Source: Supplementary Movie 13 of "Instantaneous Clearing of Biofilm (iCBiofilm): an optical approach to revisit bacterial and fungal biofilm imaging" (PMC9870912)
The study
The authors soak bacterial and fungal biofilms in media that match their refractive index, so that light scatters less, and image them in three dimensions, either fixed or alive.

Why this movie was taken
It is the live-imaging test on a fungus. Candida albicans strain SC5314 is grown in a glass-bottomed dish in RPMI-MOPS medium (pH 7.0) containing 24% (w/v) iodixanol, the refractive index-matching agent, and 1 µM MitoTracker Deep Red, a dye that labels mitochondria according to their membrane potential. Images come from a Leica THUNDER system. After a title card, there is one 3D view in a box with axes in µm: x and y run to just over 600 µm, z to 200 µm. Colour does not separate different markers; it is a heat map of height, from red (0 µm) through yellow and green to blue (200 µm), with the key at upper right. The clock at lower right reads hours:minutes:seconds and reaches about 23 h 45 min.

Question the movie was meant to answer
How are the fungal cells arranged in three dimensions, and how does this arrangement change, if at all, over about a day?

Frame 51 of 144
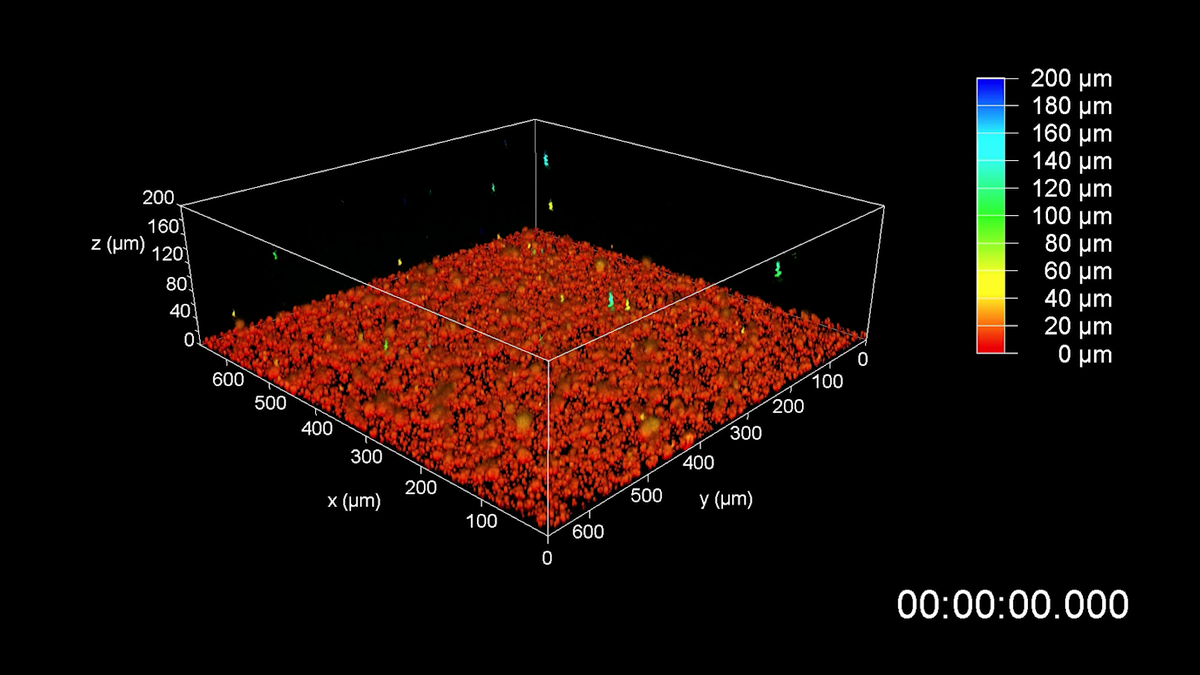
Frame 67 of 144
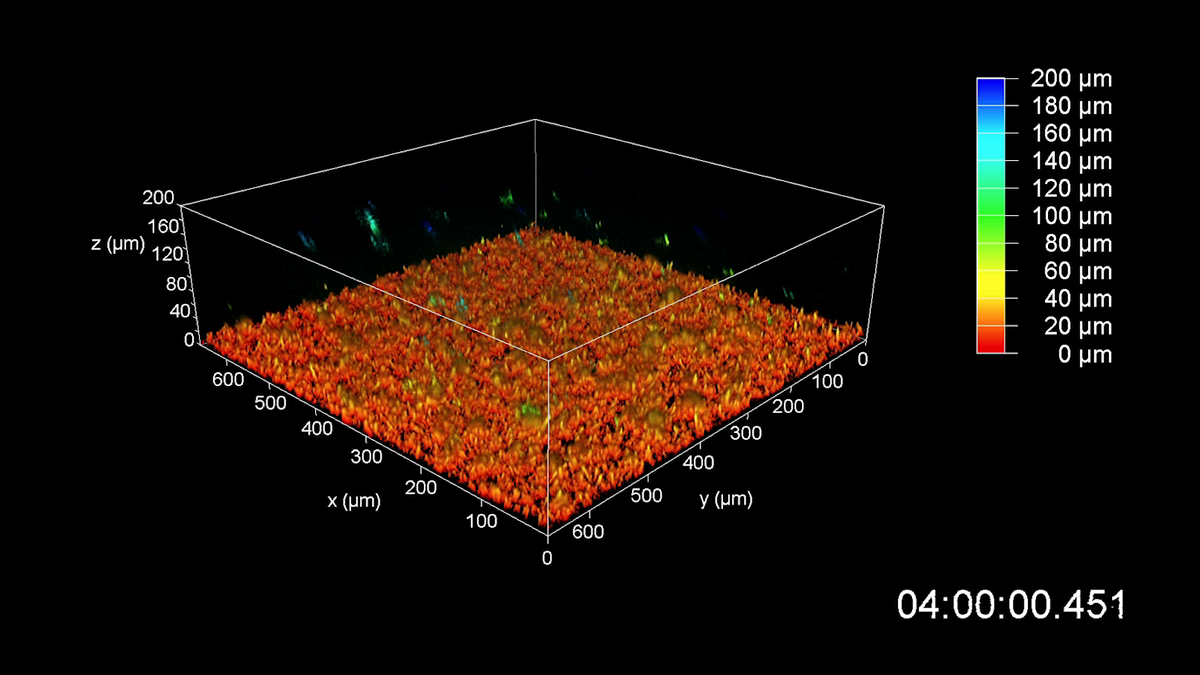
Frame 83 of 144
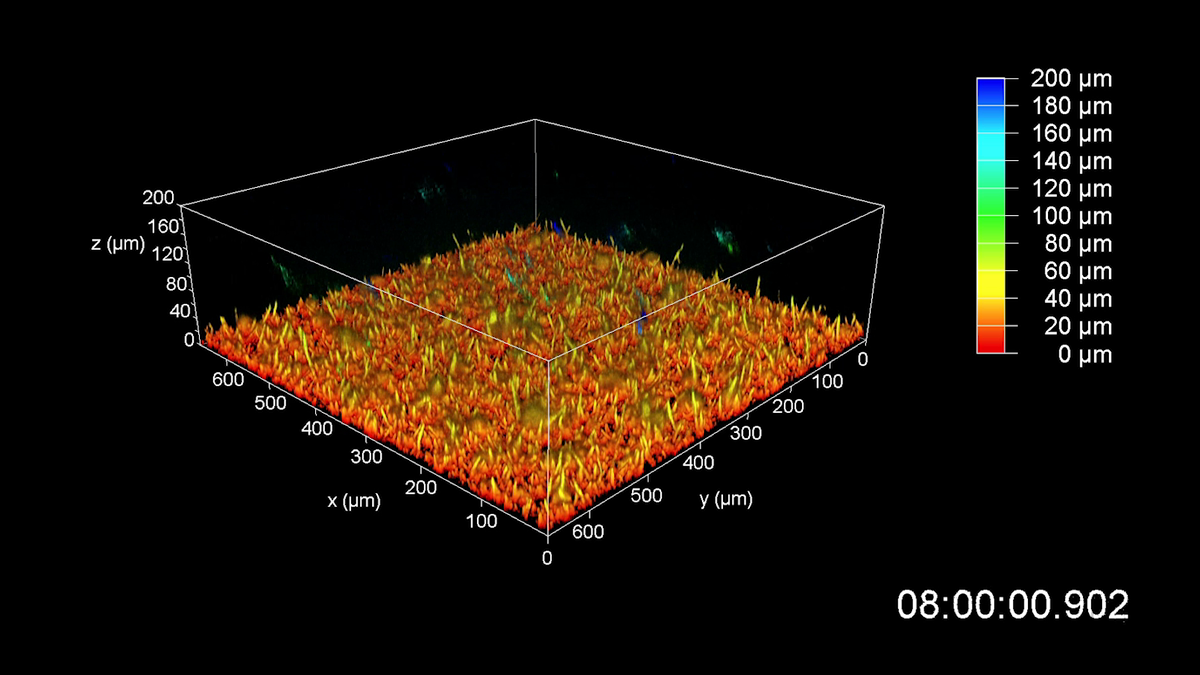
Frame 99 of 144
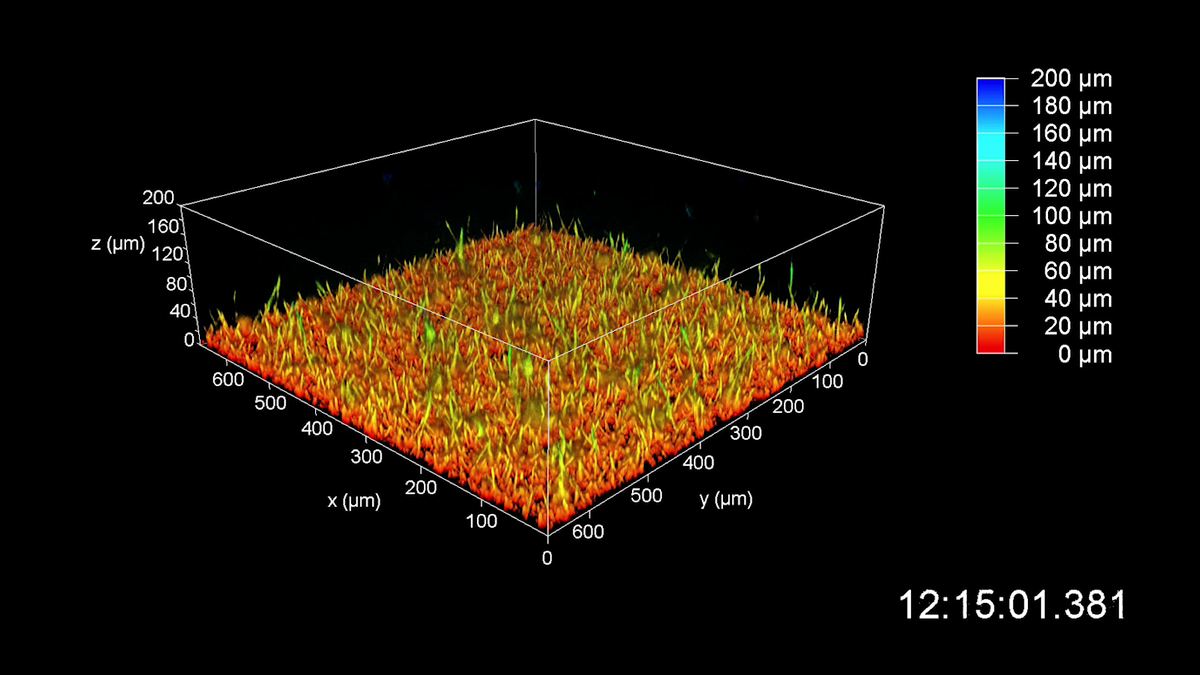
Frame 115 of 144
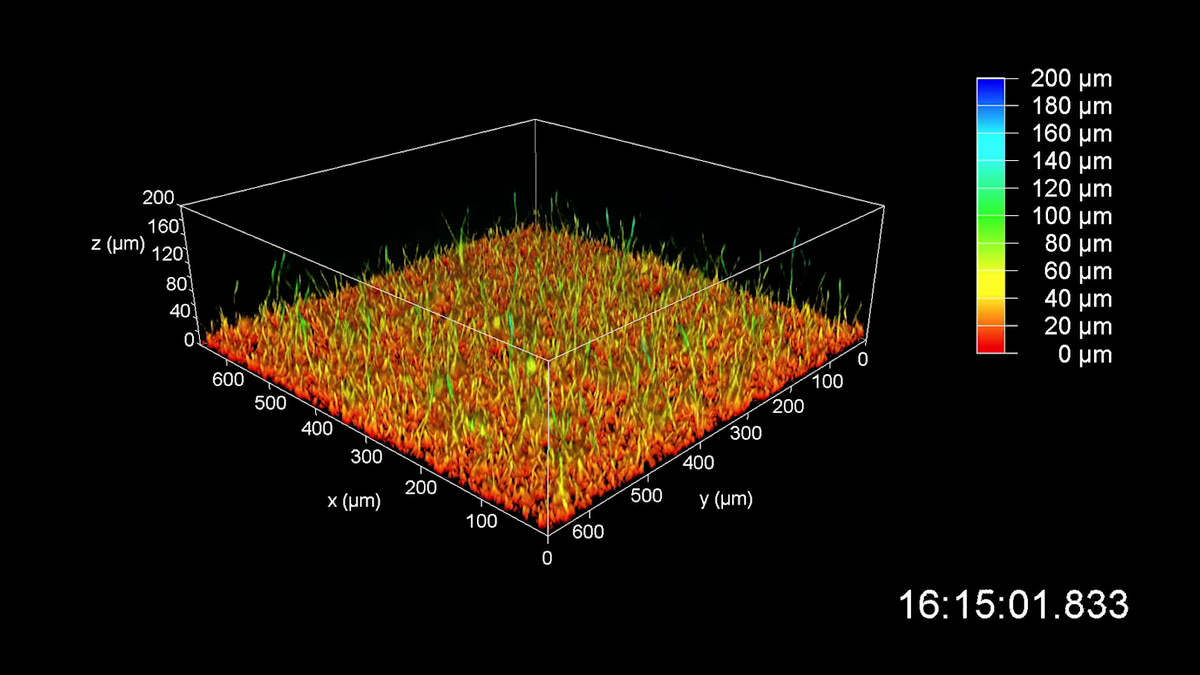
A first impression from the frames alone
The dense clearing medium may make cells nearly buoyant, keeping clusters aloft and hyphae upright. Frames: suspended labelled cells and clusters recur at many heights for hours and become more numerous up to about 2-2.5 h instead of simply settling out. Later hyphae stand mostly upright, with little sagging or matting. Established knowledge: iodixanol is a density-gradient agent, and 24% w/v should raise medium density to roughly 1.13 g/mL, close to or above values commonly reported for yeast. A single yeast in ordinary medium should sink through 200 µm in minutes. Inference: in this medium loose cells may hover or rise off the layer, and filaments may feel little downward load or even upward pull. The notes assumed sinking and explained upright growth by crowding or gradients. If buoyancy contributes, the clearing method itself shapes the architecture it is meant to reveal.

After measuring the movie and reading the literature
Does dense clearing liquid float the fungus?
Loose cells drift above one young fungal layer for about six to eight hours and later hyphae stand mostly upright, and the drifting cells lean together as a sideways current would make them, but this movie cannot show whether they sink or float, so buoyancy is plausible and untested.

No test of buoyancy could be run: cell density, an iodixanol-free or inverted dish, and fast stacks are all missing. What follows is one movie of one field.

The fungus was stuck to glass, washed, and covered with medium containing 24% iodixanol. The first reader saw loose cells hovering and later hyphae standing upright, and proposed that the dense medium holds both up.

Both sights are real. Objects present at a place for one time point rise from 9 at the start to 65 at 2 h and fall to 6 by 8.25 h. Of the 65, 40 lie at 45-70 um. Above 100 um the mean holds at 8-9.5 per frame to 6 h, though the faintest threshold shows some increase at 2-4 h. Late hyphal segments centre on vertical, half within about 6 degrees, which axial blur flatters.

The loose cells also show a lean. In the first hour their streaks are vertical at all heights. From 1.25 h they lean together, in 17 of 18 frames, from 0 degrees near the layer to 25 degrees at 150-200 um (n=264); late anchored hyphae do not. A stack is taken slice by slice, so a sideways-drifting cell is drawn leaning, and lean growing with height is what shear flow over a wall gives (inference). Against this, 17 early objects classed as persistent lean too, and Movie 5 leans in the same sense, so an instrument contribution is not excluded. Movies 6 and 7 show no clear lean, on 9 and 6 objects.

Density still matters. OptiPrep is 1.320 g/mL, interpolating to about 1.13 here, near or above common yeast values (established knowledge; source unopened). Iodixanol prevented bacterial sedimentation, S. aureus floated in iohexol, and Boothe et al. inverted their plates. Slow settling is expected; whether these cells rise or fall is unknown. New attachment argues against strong flotation, while a rising count after a wash argues against simple falling.

For hyphae the idea is weaker: biofilms grown without iodixanol show upright hyphae of about 200-500 um, though they were viewed in dense media, and Fig. 8a-c does not test orientation.

Verdict: observation confirmed; cause undecided for loose cells, and buoyancy unlikely to be the main cause for hyphae. That dense media alter settling is already known; what remains is a small, untested fungal case.

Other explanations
(1) Strong positive buoyancy: cells rise off the layer and hyphae are pulled up, about 20%. For: density arithmetic; few cells at 0 h (9) then 65 at 2 h after a wash, with 40 of 65 just above the layer; faint high objects increase at 2-4 h; the authors say a high iodixanol concentration prevented sedimentation of bacteria and diluted fungal cultures before centrifuging too; Boothe et al. incubated plates upside down because of iodixanol's density. Against: newly attaching cells; no steady upward shift of median height (scattered 60-141 um). (2) Ordinary falling of cells as the paper says, about 10%. For: attachment. Against: wash, rise from 9 to 65, medium density. (3) Buds and germlings released by the layer whatever the density: part of the best explanation, not separable here. (4) Optical, stage or rendering slant, about 10%. Against: tilt near 0 at all heights in the first hour (n=87) and near 0 for late anchored hyphae. For: the same sense of slant in Movie 5, and early persistent objects that lean (11 and 6). (5) Axial stretching of the z stack makes hyphae look more vertical: contributes, size unmeasured.

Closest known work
Nearest opened: PMC5582871 (Boothe 2017, iodixanol for live imaging): plates kept upside down because of its high density; same physical concern, cultured animal cells. PMC9870912 (source, opened): suspended C. albicans called falling; floating S. aureus biofilm in iohexol; sedimentation of bacteria prevented by iodixanol; no buoyancy claim for fungus. PMC7019761 (opened): OptiPrep makes THP-1 cells neutrally buoyant; animal cells, lower concentration. PMC6222054 (opened, passages): Cryptococcus density by Percoll; other yeast, no iodixanol. PMC10866020 (opened, passages): live C. albicans mesoscopy without iodixanol; no statement on vertical orientation returned. PMC3813559 (opened): C. albicans dry mass, no buoyant density found. PMC2824314 could not be opened. Eight searches found no test of buoyancy against hyphal orientation in a cleared live biofilm. Left as new: only the untested application to Candida, and the height-dependent lean of loose cells in this one movie.

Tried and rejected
First counting script failed through a hue-wrap error, replaced by a fixed table. Looked for a rising front in the height distribution: median height scattered, no steady rise. Vertical speed from streak length: z span 9 um in the leaning period, 12 in the upright one, stack time unpublished, so speed and direction are not recoverable. Anchored biofilm in Movie 5 as a tilt control: shapes too irregular (coherence 0.21), uninformative. One batch measurement printed nothing, rerun smaller. Early persistent objects that lean (n=11 and 6) count against a clean anchored control and were not resolved.

